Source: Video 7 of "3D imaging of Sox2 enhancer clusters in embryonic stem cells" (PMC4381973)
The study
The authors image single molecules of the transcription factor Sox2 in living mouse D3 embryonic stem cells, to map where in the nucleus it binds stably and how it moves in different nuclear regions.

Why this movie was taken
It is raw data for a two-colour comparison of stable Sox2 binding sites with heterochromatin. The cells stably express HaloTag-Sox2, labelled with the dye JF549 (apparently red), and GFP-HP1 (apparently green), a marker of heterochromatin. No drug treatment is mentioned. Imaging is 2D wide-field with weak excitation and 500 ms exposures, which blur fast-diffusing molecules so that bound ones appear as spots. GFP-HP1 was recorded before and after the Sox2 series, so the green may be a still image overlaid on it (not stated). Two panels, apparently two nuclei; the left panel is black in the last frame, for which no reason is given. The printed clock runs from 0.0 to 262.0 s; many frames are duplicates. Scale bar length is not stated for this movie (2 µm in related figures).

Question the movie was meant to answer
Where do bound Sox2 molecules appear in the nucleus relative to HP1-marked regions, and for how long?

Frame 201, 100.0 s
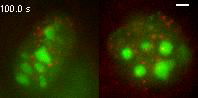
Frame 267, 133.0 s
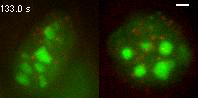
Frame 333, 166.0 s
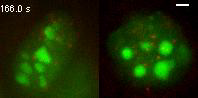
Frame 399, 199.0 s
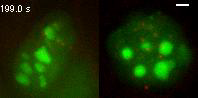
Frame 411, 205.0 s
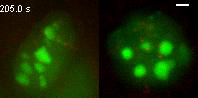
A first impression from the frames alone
The gap between two chromocenters is revisited by Sox2 for over two minutes. Seen: puncta occupy this gap until about 125 s, a neighbour is visible from 127 s, signal persists with slight shifts to 206 s, and the facing rim stays lit on and off until about 244 s. Sox2 also comes in bouts at the inner border of the lower focus from 226.5 s. Inference: a narrow strip of accessible chromatin between two compact domains may hold clustered enhancers or confine Sox2 so that it rebinds. Known: chromocenters often gather around nucleoli in mouse cells, so the strip could also be perinucleolar.

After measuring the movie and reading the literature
One lasting Sox2 spot, not repeated visits
In one nucleus, the main Sox2 signal between two dense chromatin clumps is a single glowing spot that stays lit for four minutes and then vanishes at once, so it is not a place that Sox2 molecules visit in turn, although the paper's map of this nucleus draws it as an enhancer cluster.

The first reader saw Sox2 signal between two large chromocenters and read it as repeated visits. Three tests that would settle it cannot be run here: a single-dye calibration, dark-interval imaging and a DNA-binding mutant. A wider claim that I tried also failed, as given below.

The signal is real. The red channel is contaminated by compression around bright green foci, so I worked on luminance with the static background removed. The gap then holds one compact spot, tracked from the first frame to frame 489, the longest of 574 tracks. Its brightness stays level while the background fades, and it disappears in about one frame at 244 s. Injected spots with off-periods averaging one to four frames were always caught; the real one shows only four low frames. Simulated exchange among one to four molecules never gave such a steady, gapless trace in 1,000 runs per setting; exchange among 8-16 sometimes did, in up to 5.9%, but would not end in one step. One emitter that stays put is the simplest account. That is inference: two emitters lost together, or one molecule rebinding within an exposure, remain possible.

The 'slight shifts' and later 'rim' signal are this same spot moving about 6 px, partly with a drift of red spots over what is effectively a still green image. Part of the observation does stand: a fainter neighbour comes and goes, and the lower focus's border shows short bouts near 219-248 s.

Lasting spots are not special to the gap. They occur elsewhere in this nucleus, in the left nucleus and in Video 10. Relative motion argues against dye stuck to glass, but whether the emitter is functional Sox2 or nuclear debris is open; the paper's residence of about 12 s makes 244 s surprising.

Figure 3B plots this nucleus, with the gap spot as a strong 'enhancer cluster' peak. Twelve of 13 held-out peaks coincide with tracks of at least 80 detections, about 40 s. However, of 19 peaks with tracks, only 7 were at least 90% one track, 7 ended in a clean step, and 3 met both, the gap among them. The other peaks may therefore mix several events, as the authors propose. The printed peaks also sit several pixels from their movie positions relative to HP1.

Verdict: signal confirmed; revisiting and enhancer confinement unsupported at the main gap site. This concerns one spot in one cell.

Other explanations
How many emitters: (1) different molecules exchanging at a hot site (the first reader's reading), about 5%: disfavoured by checks for this spot only; the fainter neighbour and the lower border may still be successive events. (2) Two or a few emitters lost together, about 20%. What the emitter is: (3) functional Sox2, long bound or the same molecule rebinding, about 50%; (4) dye, aggregate or misfolded HaloTag-Sox2 inside the nucleus, about 50%: against ordinary Sox2, the paper gives about 12 s specific residence, and many sites in both nuclei last far longer. Dye on the coverslip is disfavoured because spots move relative to each other. (5) Compression artefact: rejected for the main spot (compact in luminance, noise autocorrelation 0.03 at one frame), but likely for the vertical red streak at the upper focus edge. (6) Overlay drift explains part of the 'facing rim' phase. (7) Perinucleolar strip: untestable, no nucleolar marker.

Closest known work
Nearest, opened: PMC4381973, the source. Same nucleus and same peak; it reads the peak as an enhancer cluster. Left as new: in the raw movie this peak is one continuous spot with one-step loss. PMC5156526 (opened, passages): Halo-Sox2 in mouse ES cells at 2 Hz, dwell fit with H2B bleaching correction, 90% FRAP recovery in 19.7 s; no lasting single-spot sites in the passages read. PMC9090491 (opened, passages): SRF clusters mapped by tracking; cites DNA binding of a few seconds to 1-2 min. PMC5482060 (opened, passages): long-lived receptor binding and sampling bias. Abstracts only: PMC6037474 (TBP bound for minutes in ES cells); PMC3520911 and PMC7060173 (repeated localizations of one fluorophore mimic clusters); PMC3774629 (non-specific probe binding gives immobile spots).

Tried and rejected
The wider claim that most EnC peaks are single emitters (3 of 19 meet both criteria; 12 of 19 draw more than 10% of their signal from other tracks, though broken links inflate this, and peaks 4 and 5 share their longest track). Raw red channel for intensity. Gap-versus-random-window enrichment as evidence of recurrence. Coverslip dye. Ten searches of open-access papers found no report of lasting Sox2 dwells of this kind and no re-analysis of this map; the original Sox2 residence-time paper was not found there, so absence is weak evidence.

